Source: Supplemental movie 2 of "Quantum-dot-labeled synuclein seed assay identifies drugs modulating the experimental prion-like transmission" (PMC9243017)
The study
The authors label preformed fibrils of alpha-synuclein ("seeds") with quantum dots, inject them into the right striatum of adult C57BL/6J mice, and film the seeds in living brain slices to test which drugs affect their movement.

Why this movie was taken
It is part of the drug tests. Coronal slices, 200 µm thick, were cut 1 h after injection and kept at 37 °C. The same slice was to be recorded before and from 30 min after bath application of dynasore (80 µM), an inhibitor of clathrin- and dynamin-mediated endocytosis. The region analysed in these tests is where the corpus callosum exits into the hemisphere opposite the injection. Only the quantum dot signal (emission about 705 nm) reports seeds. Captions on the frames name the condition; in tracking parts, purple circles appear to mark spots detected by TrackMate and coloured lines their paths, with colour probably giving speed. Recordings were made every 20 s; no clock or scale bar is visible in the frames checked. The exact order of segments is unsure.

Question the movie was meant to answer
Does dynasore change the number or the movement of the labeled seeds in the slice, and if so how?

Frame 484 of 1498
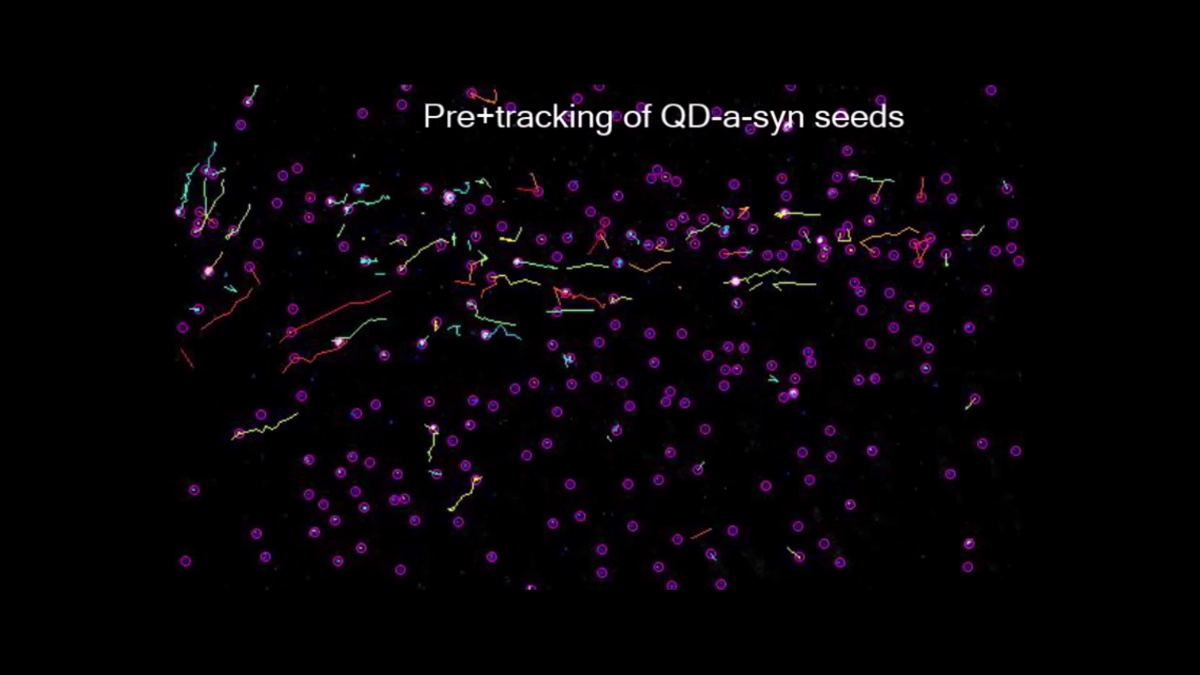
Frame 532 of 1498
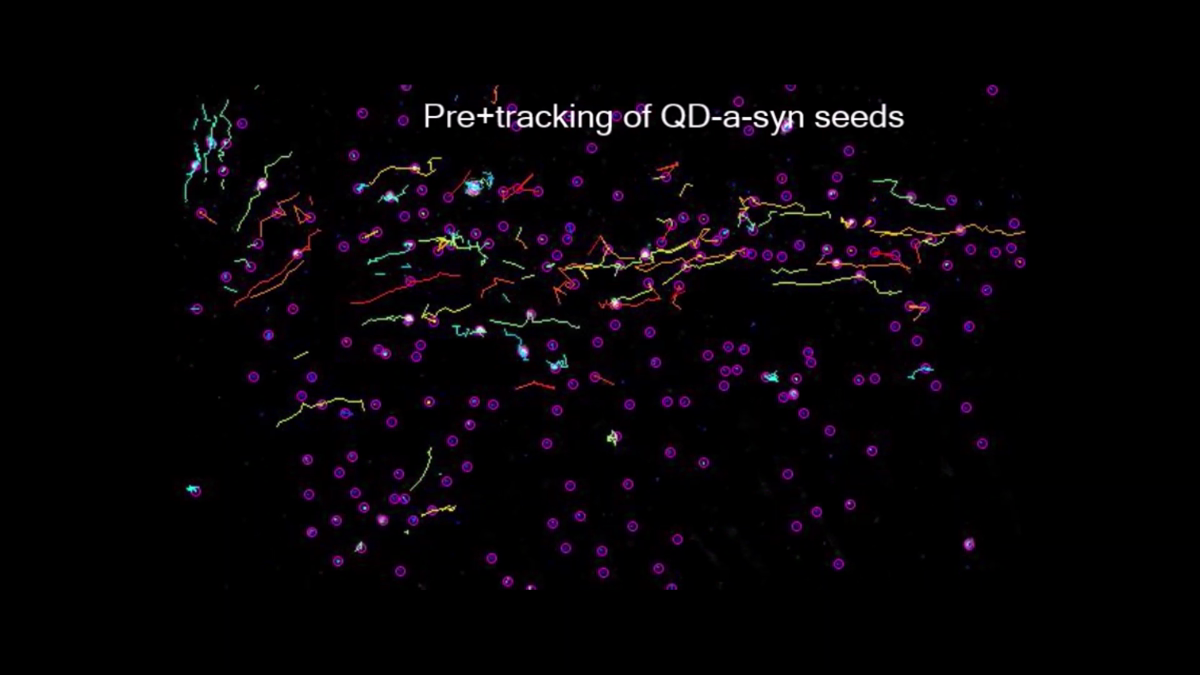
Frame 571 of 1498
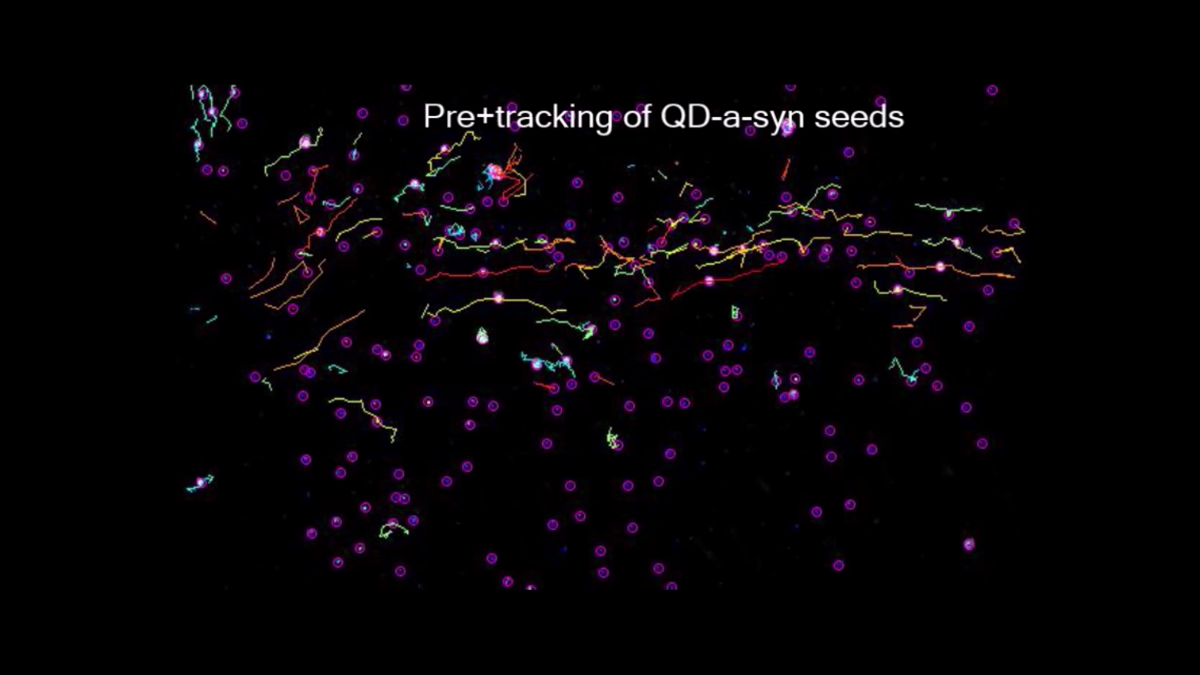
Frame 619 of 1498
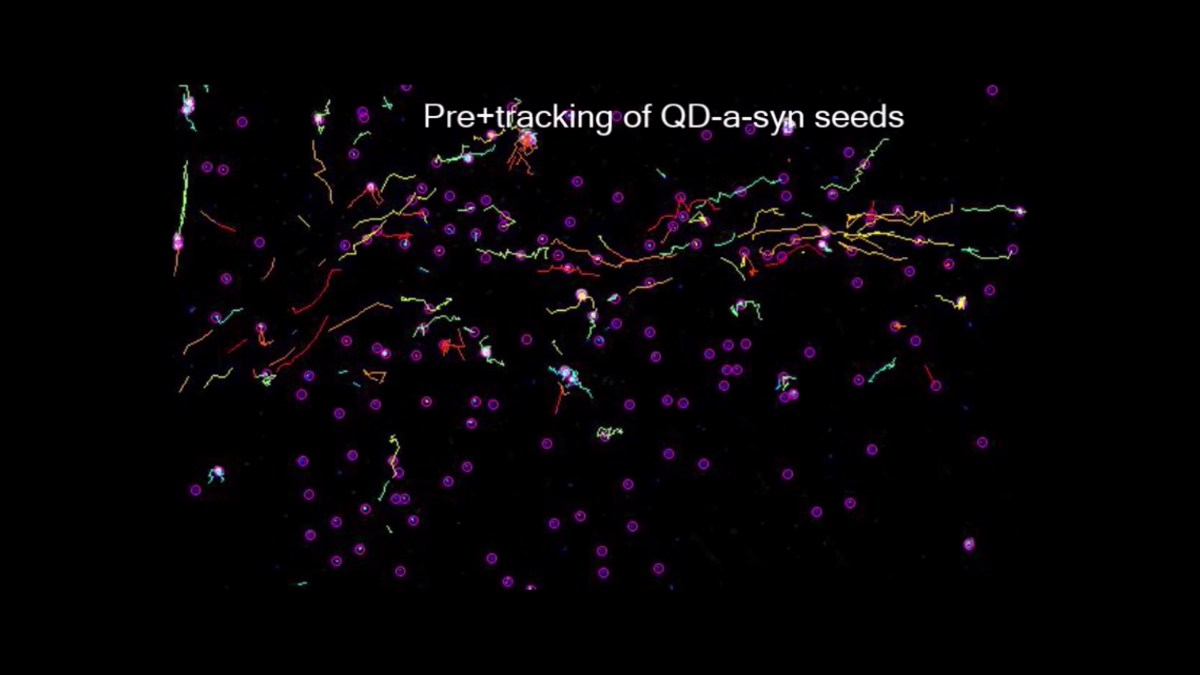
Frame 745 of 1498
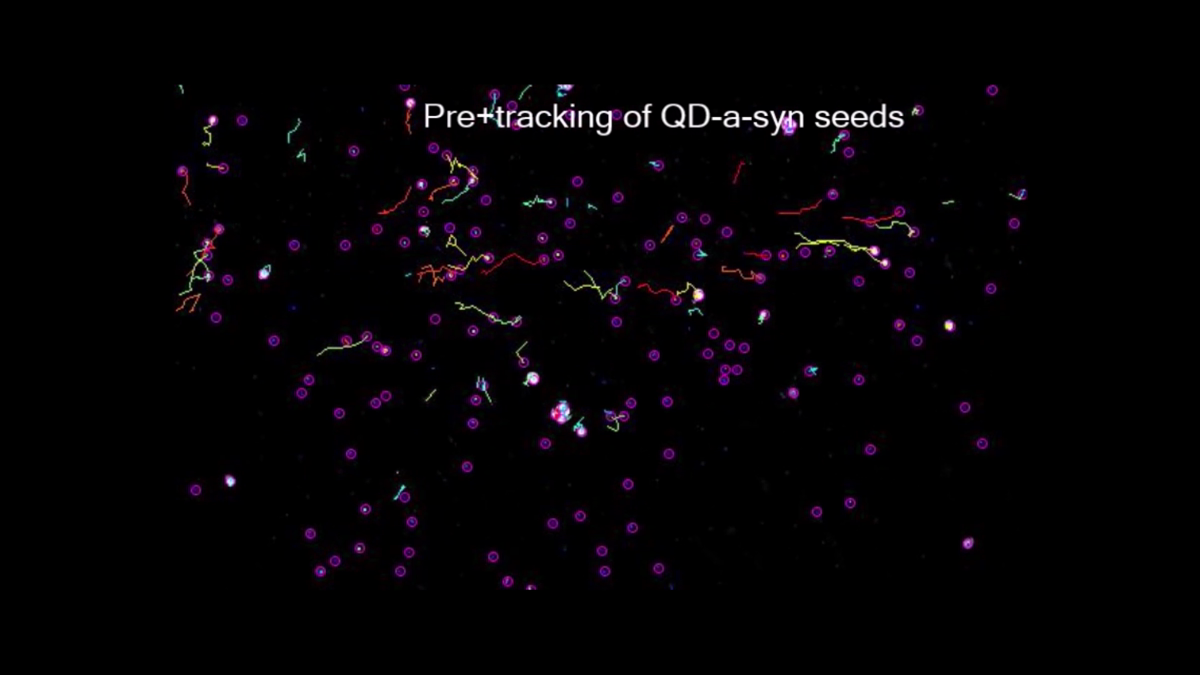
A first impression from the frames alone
The track speed scale seems to differ between conditions, so the tracking view may exaggerate the slowing. Seen in frames: a baseline seed near the medial bend, probably the same one in frames 487 and 528, moves at roughly 0.6 µm/s and its track is drawn at the top of the colour scale. Under dynasore, seeds entering the same bend at about 0.8 µm/s are drawn in the middle of the scale, and one at about 1.1 µm/s still falls short of the top. Inference: if colour encodes speed, each condition was probably scaled to its own range, perhaps stretched by a few very fast fragments under dynasore. The general shift toward the low end of the scale under drug would then not be a direct measure of slower seeds. The estimates assume that both tracking crops have the same scale.

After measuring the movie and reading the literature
Baseline and drug tracks are coloured differently
In one brain-slice movie the same seed speed is drawn redder before dynasore than under it, possibly because baseline colours follow each seed's fastest step and drug colours its average speed, so the change to blue overstates a smaller but real slowing.

What cannot be tested comes first: without the TrackMate project or a colour bar, the colour rule can only be inferred, and everything here is one slice in one movie.

The movie asks whether dynasore, a blocker of dynamin-dependent endocytosis, changes seed number or movement in the contralateral callosum. In the tracking views the paths turn from red and yellow to blue and green, which a viewer will read as strong slowing. I asked whether one colour means one speed.

Lengths and times are comparable: crop magnification 1.37 and 1.355, equal 50 µm bars, about 20 s per kept frame in both. Yet at mean speeds of 0.4-0.6 µm/s, 27 of 30 baseline tracks are redder than every one of 11 dynasore tracks; three overlap. At the medial bend, five baseline seeds at 0.56-0.71 µm/s are red, while dynasore seeds at 0.50-0.60 are green. The reported mismatch is real.

The proposed cause is only partly right. Under dynasore, colour follows mean speed (58 of 63 tracks on one line), and the top of that scale, about 1.2-1.3 µm/s, matches a two-spot fragment making a single 1.2 µm/s jump. But baseline colours are not a narrower version of that scale: seeds averaging 1.0 µm/s are orange while others averaging 0.64 are red, and no mean-speed scale fits more than 26 of 84 tracks. A scale based on the fastest single step fits 53 of 84. I think baseline was probably coloured by maximum speed and dynasore by mean speed, about 70%. Against it: the idea came after seeing the data, 31 of 84 tracks miss the line, the all-track bootstrap interval just includes zero, and narrow speed bands do not separate the two variables.

Movie 4 is a partial control: baseline and riluzole share similar colour per speed, and colour follows mean better than fastest step in both.

The slowing is not wholly illusory. Drawn median colour falls from 0.80 to 0.21 of the scale. With one rule for both it would fall from 0.39 to 0.21 (mean) or 0.80 to 0.36 (fastest step). Raw-view tracking, which ignores colour, gives 0.40 to 0.29 µm/s, though its linking gate may clip fast seeds.

The paper does not rest its conclusion on these colours: Table 1 says velocity unchanged and Fig. 3b plots a modest decline without a p value. I found no statement of the movie's colour rule. The nearest opened work, PMC8041175, documents poorly explained image colours as a common fault. This is a display artefact worth a redraw on one rule, with little new biology.

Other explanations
1) Same variable (mean speed), each condition on its own range (first reader): accounts for the dynasore view and the average offset; against, non-monotone Pre colours and at most 26 of 84 fitted. About 20%, since mislinks in my Pre tracks, or fragments of longer TrackMate tracks, could blur the relation.
2) Same rule, only real slowing: against, 27 of 30 matched-speed tracks differ. About 3%; 9 of 84 Pre tracks do lie near the dynasore line.
3) Different crop scale or playback interval: excluded. <2%.
4) Dynasore also coloured by fastest step on a wider range (top 2.6): fits 51 of 63 but rho 0.45 vs 0.80, partial correlation given mean -0.08. About 3%.
5) TrackMate mislinks in the crowded Pre field raise its mean speed beyond what I linked: possible contributor, not excluded.

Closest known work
PMC9243017 (source, passages and Figs 2, 3 opened): plots dynasore velocity as unchanged; does not discuss the movie's colour rule.
PMC8041175 (passages opened): nearest general result; surveys published image figures and names insufficient explanation of colours and annotations as a common problem. Same kind of fault; nothing read there on different colour rules between compared panels, nor on this movie.
PMC9949169 (abstract only): checklists for publishing images.
PMC7670479 (abstract only): TrackMate use.
PMC4789229 (abstract only): axonal transport of alpha-synuclein fibrils; context only.
Left as new: only the specific measurement that this movie's two tracking views do not share a colour rule.

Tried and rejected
Single scale ratio of 1.74 from mean speed: withdrawn as a physical scale, because cleanly drawn Pre tracks at about 1.0 µm/s were orange and several at 0.47-0.48 µm/s were cyan, not mislinks as I first assumed. 'No overlap at matched speed' (6 vs 12 tracks) was too strong: with more tracks, 3 of 30 overlap. Pre tops of 0.7-0.9 µm/s withdrawn for the same reason. First linking script gave no output. Random matching of mid-movie Pre frames failed and was replaced. Movie 3 not measured (few tracks under inhibitor). Circle counts not used as seed numbers.

